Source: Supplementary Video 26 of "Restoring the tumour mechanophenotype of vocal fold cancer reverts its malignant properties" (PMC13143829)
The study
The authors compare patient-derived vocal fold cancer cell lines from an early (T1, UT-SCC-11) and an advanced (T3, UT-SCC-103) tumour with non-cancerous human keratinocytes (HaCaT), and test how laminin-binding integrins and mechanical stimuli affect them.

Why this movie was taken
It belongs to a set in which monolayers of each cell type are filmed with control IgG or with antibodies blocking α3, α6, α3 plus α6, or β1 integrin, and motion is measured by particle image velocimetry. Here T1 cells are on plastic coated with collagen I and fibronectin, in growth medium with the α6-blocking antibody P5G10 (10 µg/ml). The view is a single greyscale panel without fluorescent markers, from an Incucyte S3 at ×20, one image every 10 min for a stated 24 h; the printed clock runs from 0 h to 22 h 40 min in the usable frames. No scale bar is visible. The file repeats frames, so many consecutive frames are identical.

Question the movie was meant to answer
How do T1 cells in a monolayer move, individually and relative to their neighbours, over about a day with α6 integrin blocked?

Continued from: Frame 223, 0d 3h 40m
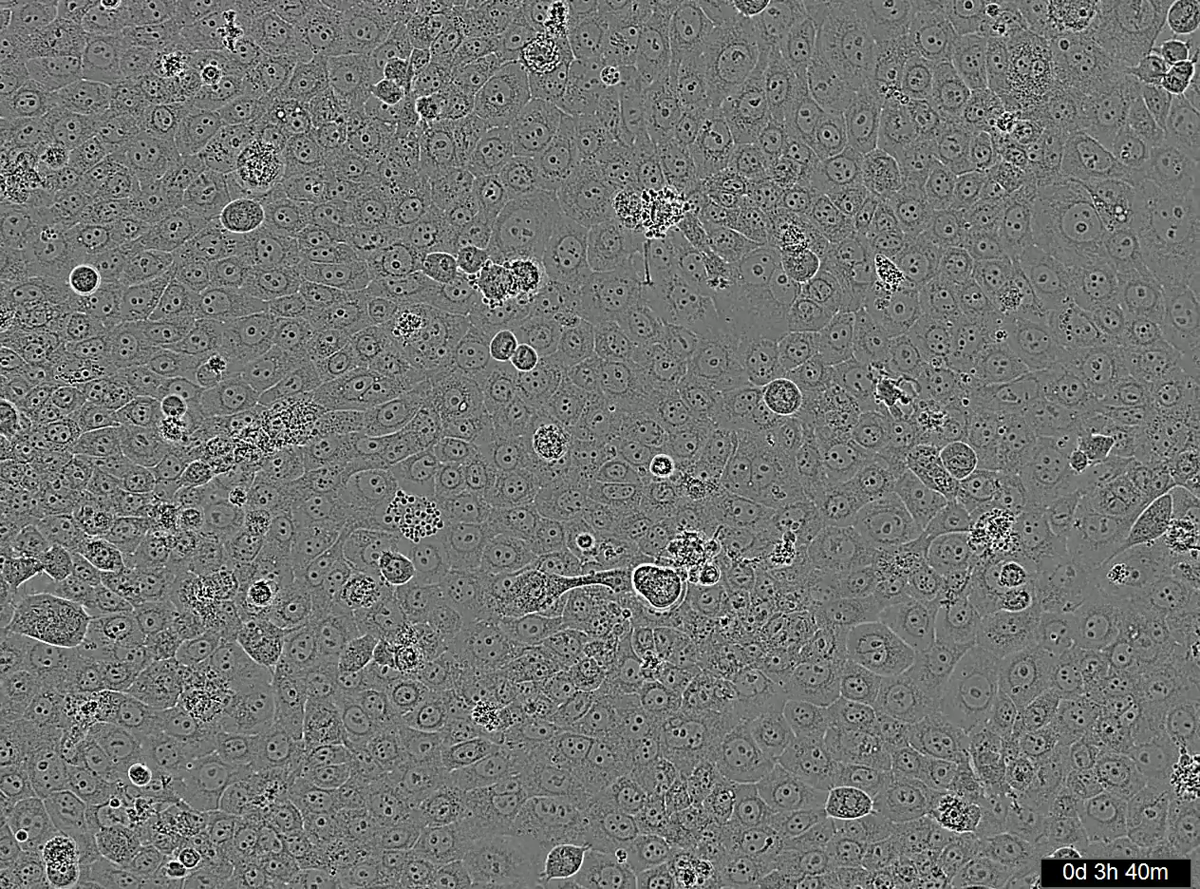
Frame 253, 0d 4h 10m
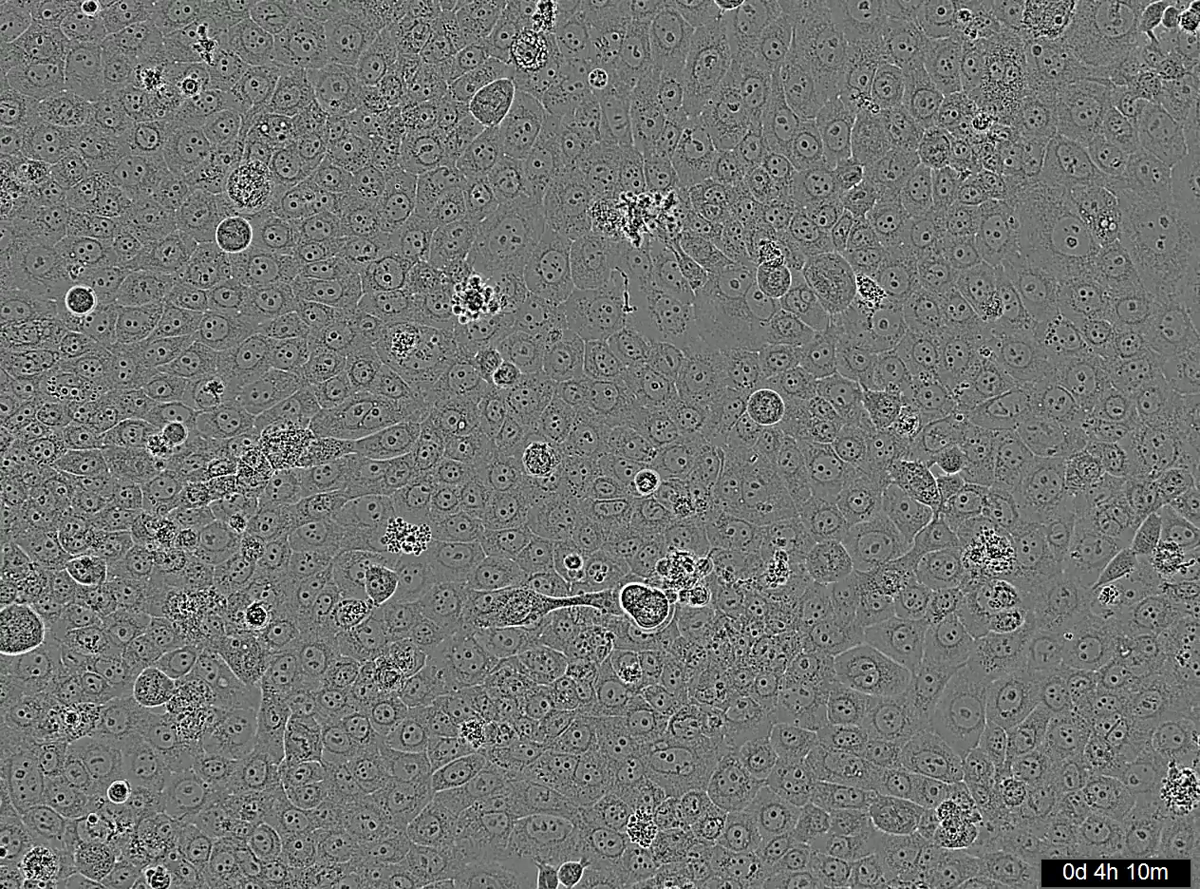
The sheet keeps returning mitotic cells to the substrate while dead cells linger on it. Near the lower edge, a spiky, contracting cell is round by 3 h 50 min and two daughters by 4 h 10 min. To its upper right, an oval cell splits by 3 h 50 min and its daughters have nearly flattened 10 min later. The daughter pair above centre spreads more slowly: it darkens but is still partly rounded at 4 h 10 min, so regaining adhesion takes different times in different cells.

The broad multinucleated cell has become smooth, round and bright-edged without blebbing, which favours entry into mitosis over death, although it has not divided. Another large cell near the upper edge also rounds up.

The blebbing bodies above the process-bearing cell merge into a single cluster that shrinks, supporting apoptosis, and no lasting gap opens beneath it. Intact neighbours still move together, their direction turning gradually across the sheet, as expected of coupled flow.

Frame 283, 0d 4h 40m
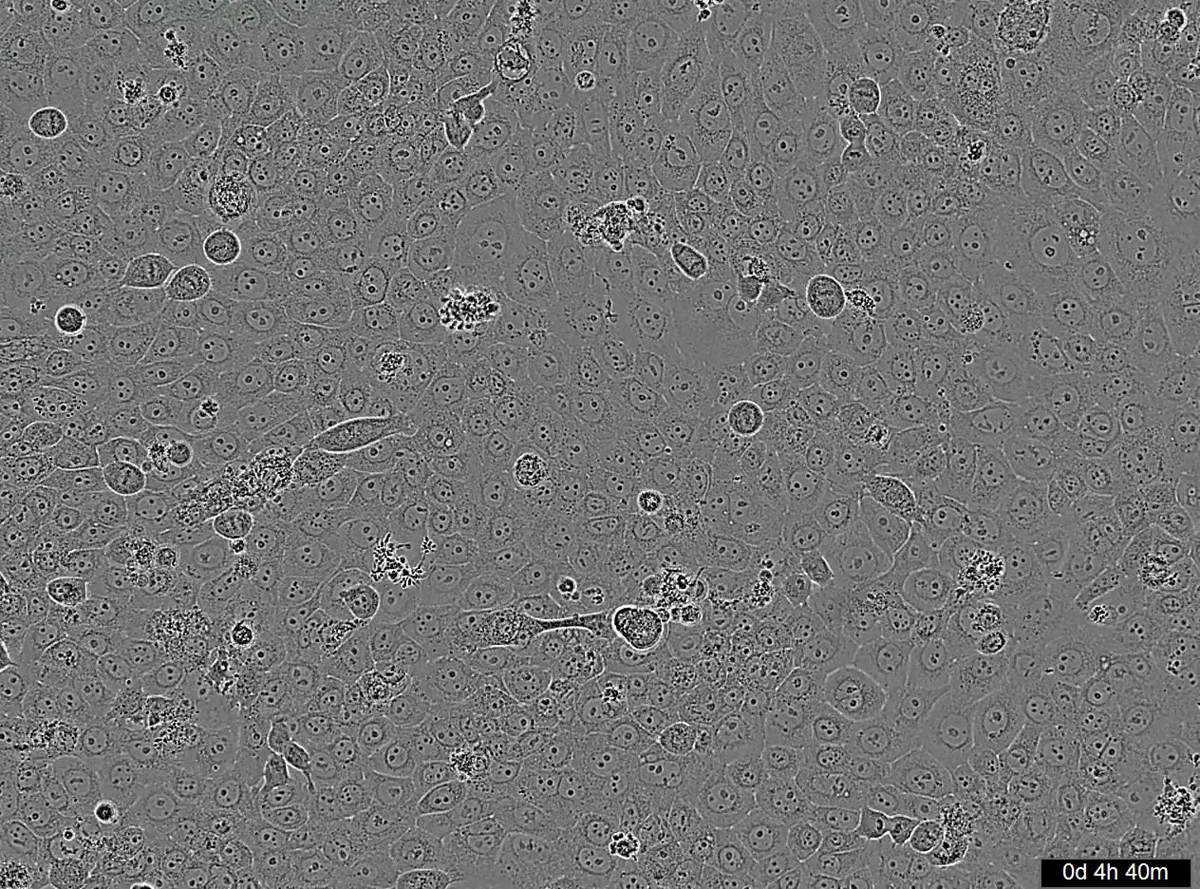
The sheet enters a busier spell of cell division while still flowing together. In its left part, two neighbouring flat cells draw in from 4 h 30 min and are oval and bright-edged by 4 h 40 min, pressed side by side. Two more cells round up below them. Near the upper left edge, a newly rounded cell shows a central band, probably aligned chromosomes. No lasting gap opens around these cells, so their neighbours appear to accommodate the release.

The large round cell near the upper edge has divided by 4 h 30 min, and its daughters are angular 10 min later. The slower pair above centre has merged into the sheet by 4 h 20 min, so its respreading was delayed rather than blocked by α6 antibody. The multinucleated cell leaves the field undivided, so its fate is unknown.

One granular dead cell to the left of the process-bearing cell separates into beads, consistent with apoptotic fragmentation. The process-bearing cell's partner still has not divided.

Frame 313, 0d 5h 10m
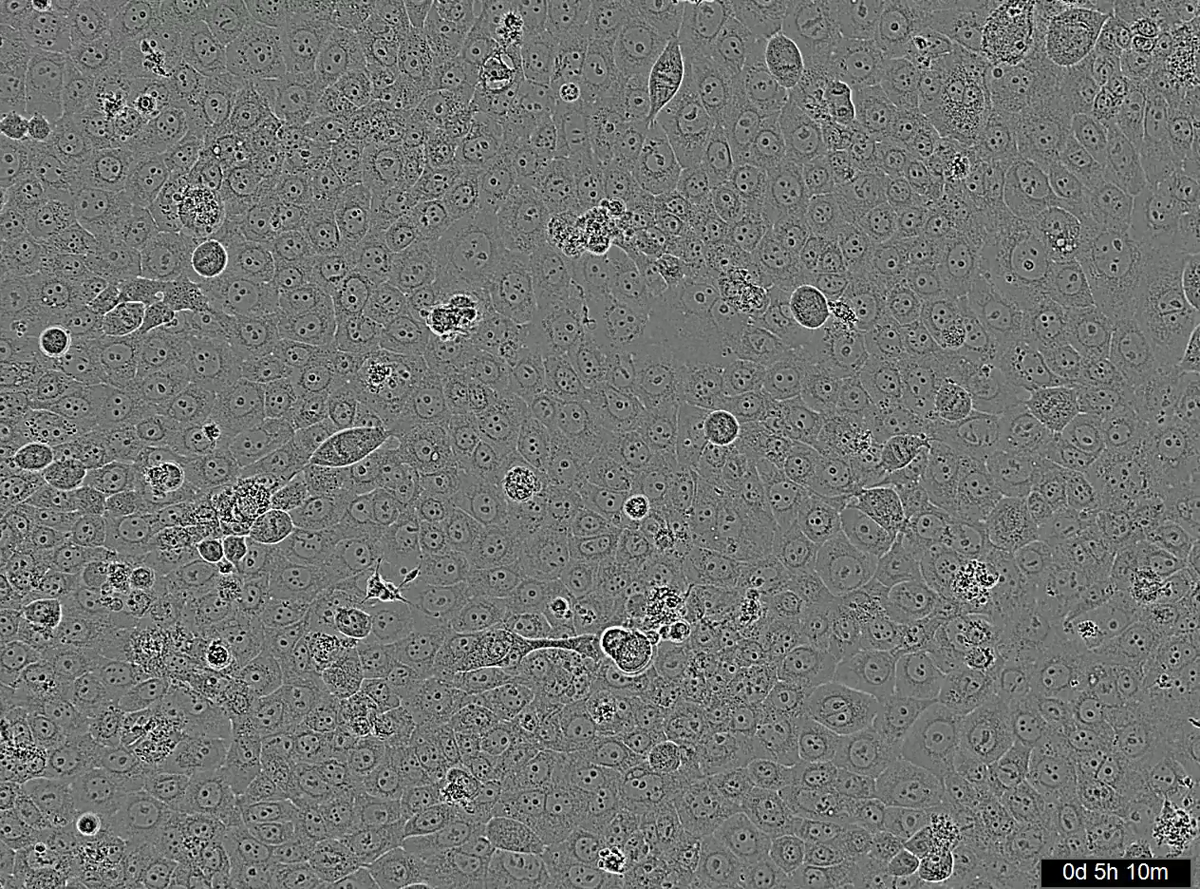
The sheet works through its burst of mitoses, and the daughters win back the substrate within one or two frames. The two neighbours pressed together on the left divide one after the other: the first has split by 4 h 50 min, the second by 5 h 0 min, and their angular daughters are flattening at 5 h 10 min. The cell with the central band near the upper left edge is two daughters by 5 h 0 min, confirming metaphase. Below, one cell splits by 4 h 50 min and its daughters nearly merge into the sheet by 5 h 10 min, while another has just divided. Two cells near the upper edge draw in, probably to enter mitosis.

The beaded dead cell collapses into a compact body with thin spikes, probably late apoptotic shrinkage around remaining attachments. The process-bearing cell's partner is resolving into two bodies: a smaller lobe nearest the process bulges from a larger paler one that already had a thin outer rim. Neither lobe spreads, so this looks less like normal daughters than like two overlapping cells, one cell inside another, or one dying cell that swells on one side. Intact neighbours still travel together, with less sideways motion toward the lower right.

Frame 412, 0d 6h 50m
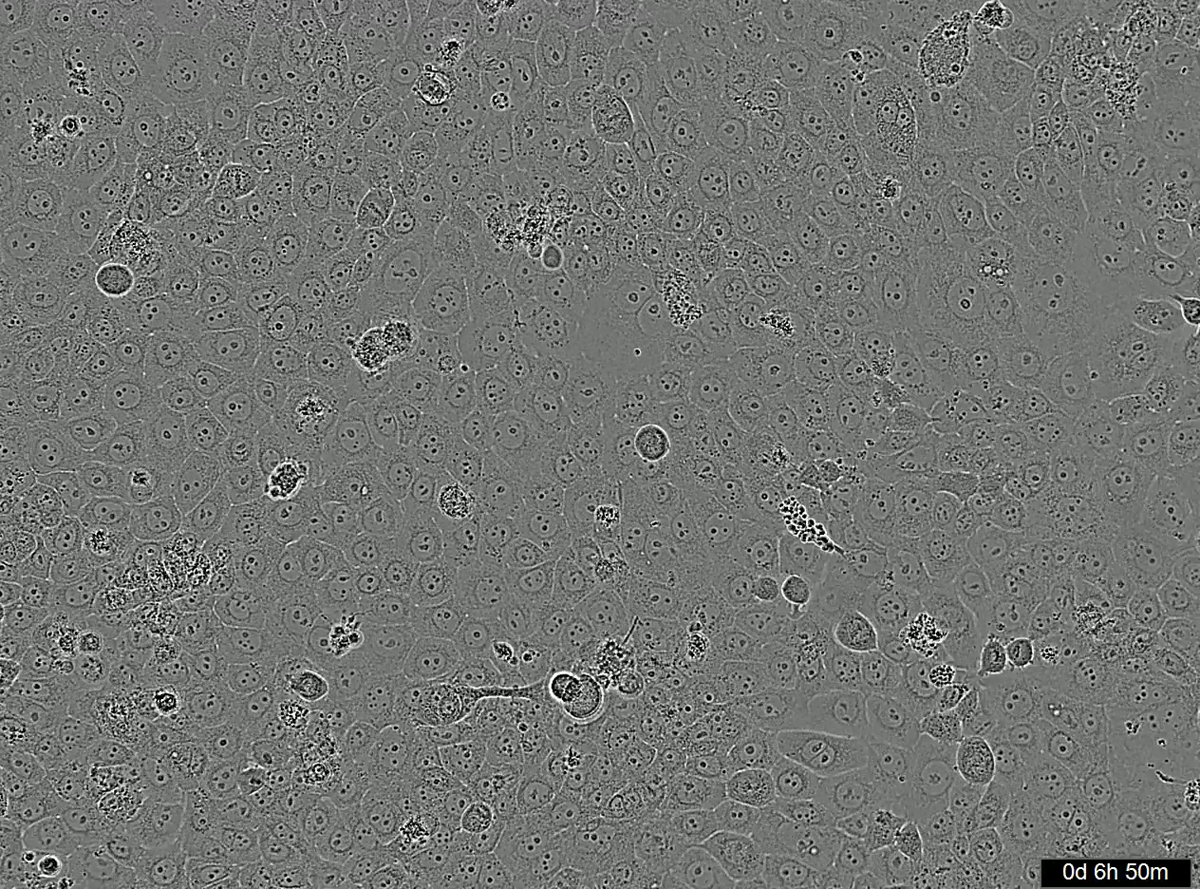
Death and division are proceeding side by side in a sheet that still flows as one. To the left, a spindle-shaped cell that looked ready to round up instead breaks into blebs by 5 h 20 min, scatters beads by 5 h 40 min, then compacts. Right of centre, an angular cell becomes ragged by 6 h 30 min and a string of beads by 6 h 50 min. Both resemble apoptosis, and no lasting gap opens, probably because neighbours spread beneath them. Beside the second, a cell that rounds by 6 h 10 min has divided by 6 h 50 min.

Of the two cells near the upper edge thought to be entering mitosis, one divides by 5 h 20 min, but the spindle-shaped one thins and merges back without a clear split.

Two smooth round cells stay undivided. The one above centre is the tailed cell that released about 2 h 40 min, so it has now been off the substrate for nearly 4 h; the one at upper left has been round for about 3 h. Stalled mitosis or poor attachment would explain both. In the process-bearing cell's partner, the smaller lobe shrinks and darkens against the larger pale one, unlike typical daughters. Neighbours move together, more sideways at upper left and more diagonally below.

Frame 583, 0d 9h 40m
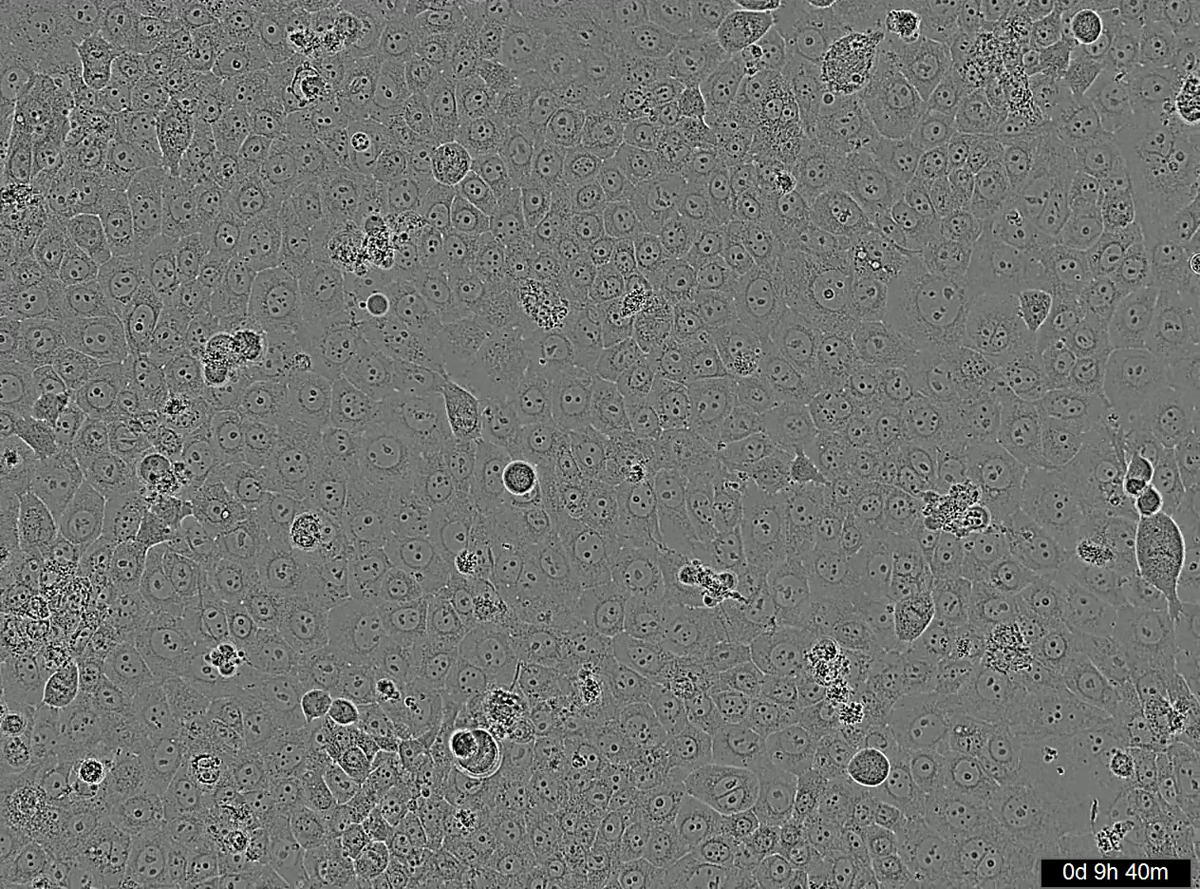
The sheet keeps flowing and dividing under α6 blockade, but its cells leave mitosis at very different speeds. To the left of the process-bearing cell, an oval cell rounds by 7 h 20 min, has divided by 8 h 10 min and is flattening back by 8 h 40 min. A flat cell closer by draws in at 8 h 40 min and is two daughters by 9 h 40 min. The upper-left round cell splits by 7 h 40 min after nearly 4 h, and its daughters are back in the sheet about 20 min later, so its mitosis was prolonged rather than blocked.

By contrast, the round cell near the centre and a larger one at lower right remain undivided for all 170 min, suggesting mitotic arrest or failed attachment. A new blebbing cluster on the right, present by 7 h 20 min, resembles apoptosis.

Cells above centre travel about half as far again as those near the upper right, and only slightly farther than those at lower left, as expected of regional flow. The long process fades and shortens while its owner's partner changes: the smaller lobe condenses into a dark sphere by 8 h and by 9 h 40 min is nested in the pale body as a crescent. This may be a cell inside another, or one dying cell with a large swelling.

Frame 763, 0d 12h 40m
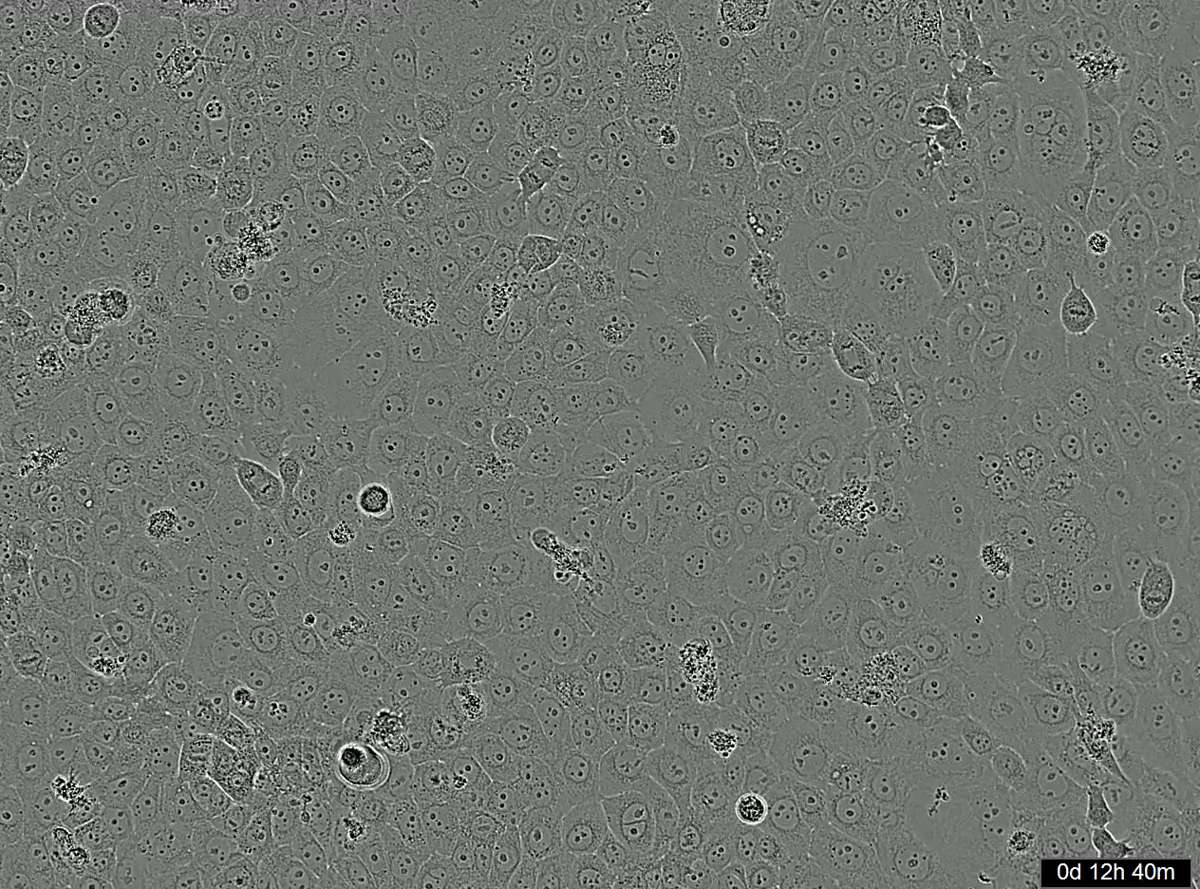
The sheet is resolving its stalled cells in different ways while the rest flows on. The large round cell at lower right, undivided since before 9 h 40 min, breaks into blebs by 10 h 40 min and condenses into a smaller granular body by 11 h 40 min. This resembles apoptosis, perhaps after mitotic arrest or failed attachment. The round cell near the centre has neither divided nor respread for the whole interval, and it still rides with the sheet. In the process-bearing cell's partner, the dark sphere compacts further and stays set within the rim of the pale body.

Normal mitosis continues beside them. The daughters formed just before 9 h 40 min have flattened by 10 h 10 min, so adhesion still recovers quickly with α6 blocked. By 12 h 40 min, new oval and teardrop-shaped cells on the right have drawn in, one trailing a thin tail that probably marks remaining attachment.

Neighbours keep a shared main direction, but upper cells also veer up, those lower down run nearly straight, and a few at lower right turn slightly down. The whole view, plate included, steps briefly near 12 h, but that shift is uniform and cannot produce this divergence, which suggests locally spreading collective flow, perhaps helped by added cells.

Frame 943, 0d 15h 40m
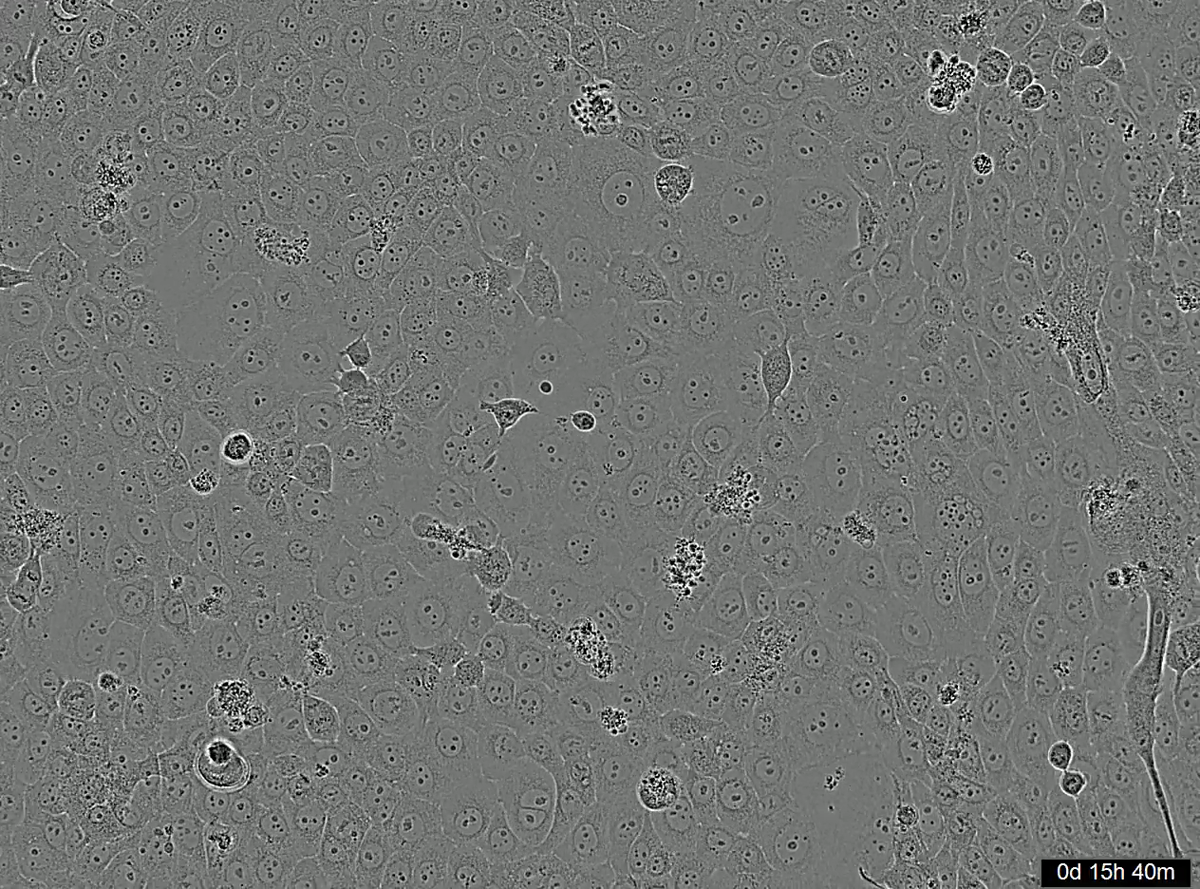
The sheet keeps flowing under α6 blockade while some released cells return to it and others die. The long-stalled round cell, now left of centre, is still smooth at 13 h 30 min, about 11 h after it released, then blebs abruptly by 13 h 40 min and is compact and still unspread by 14 h 40 min. Apoptosis is likely, although transient blebbing after failed mitosis could look similar. At the centre, a contracting cell leaves fragments beside an angular remnant, and another blebs near the upper right by 15 h 10 min.

Successful divisions continue: below centre, a cell rounded at 14 h 40 min is two daughters by 15 h 10 min and angular, flattening daughters by 15 h 40 min. Right of centre, a tailed cell stays partly attached and undivided for about 2 h.

Neighbours still share a direction, but lower cells no longer move downward. At the right, elongated cells and one very long, thick spindle lie across the flow, perhaps reflecting compression or shear.

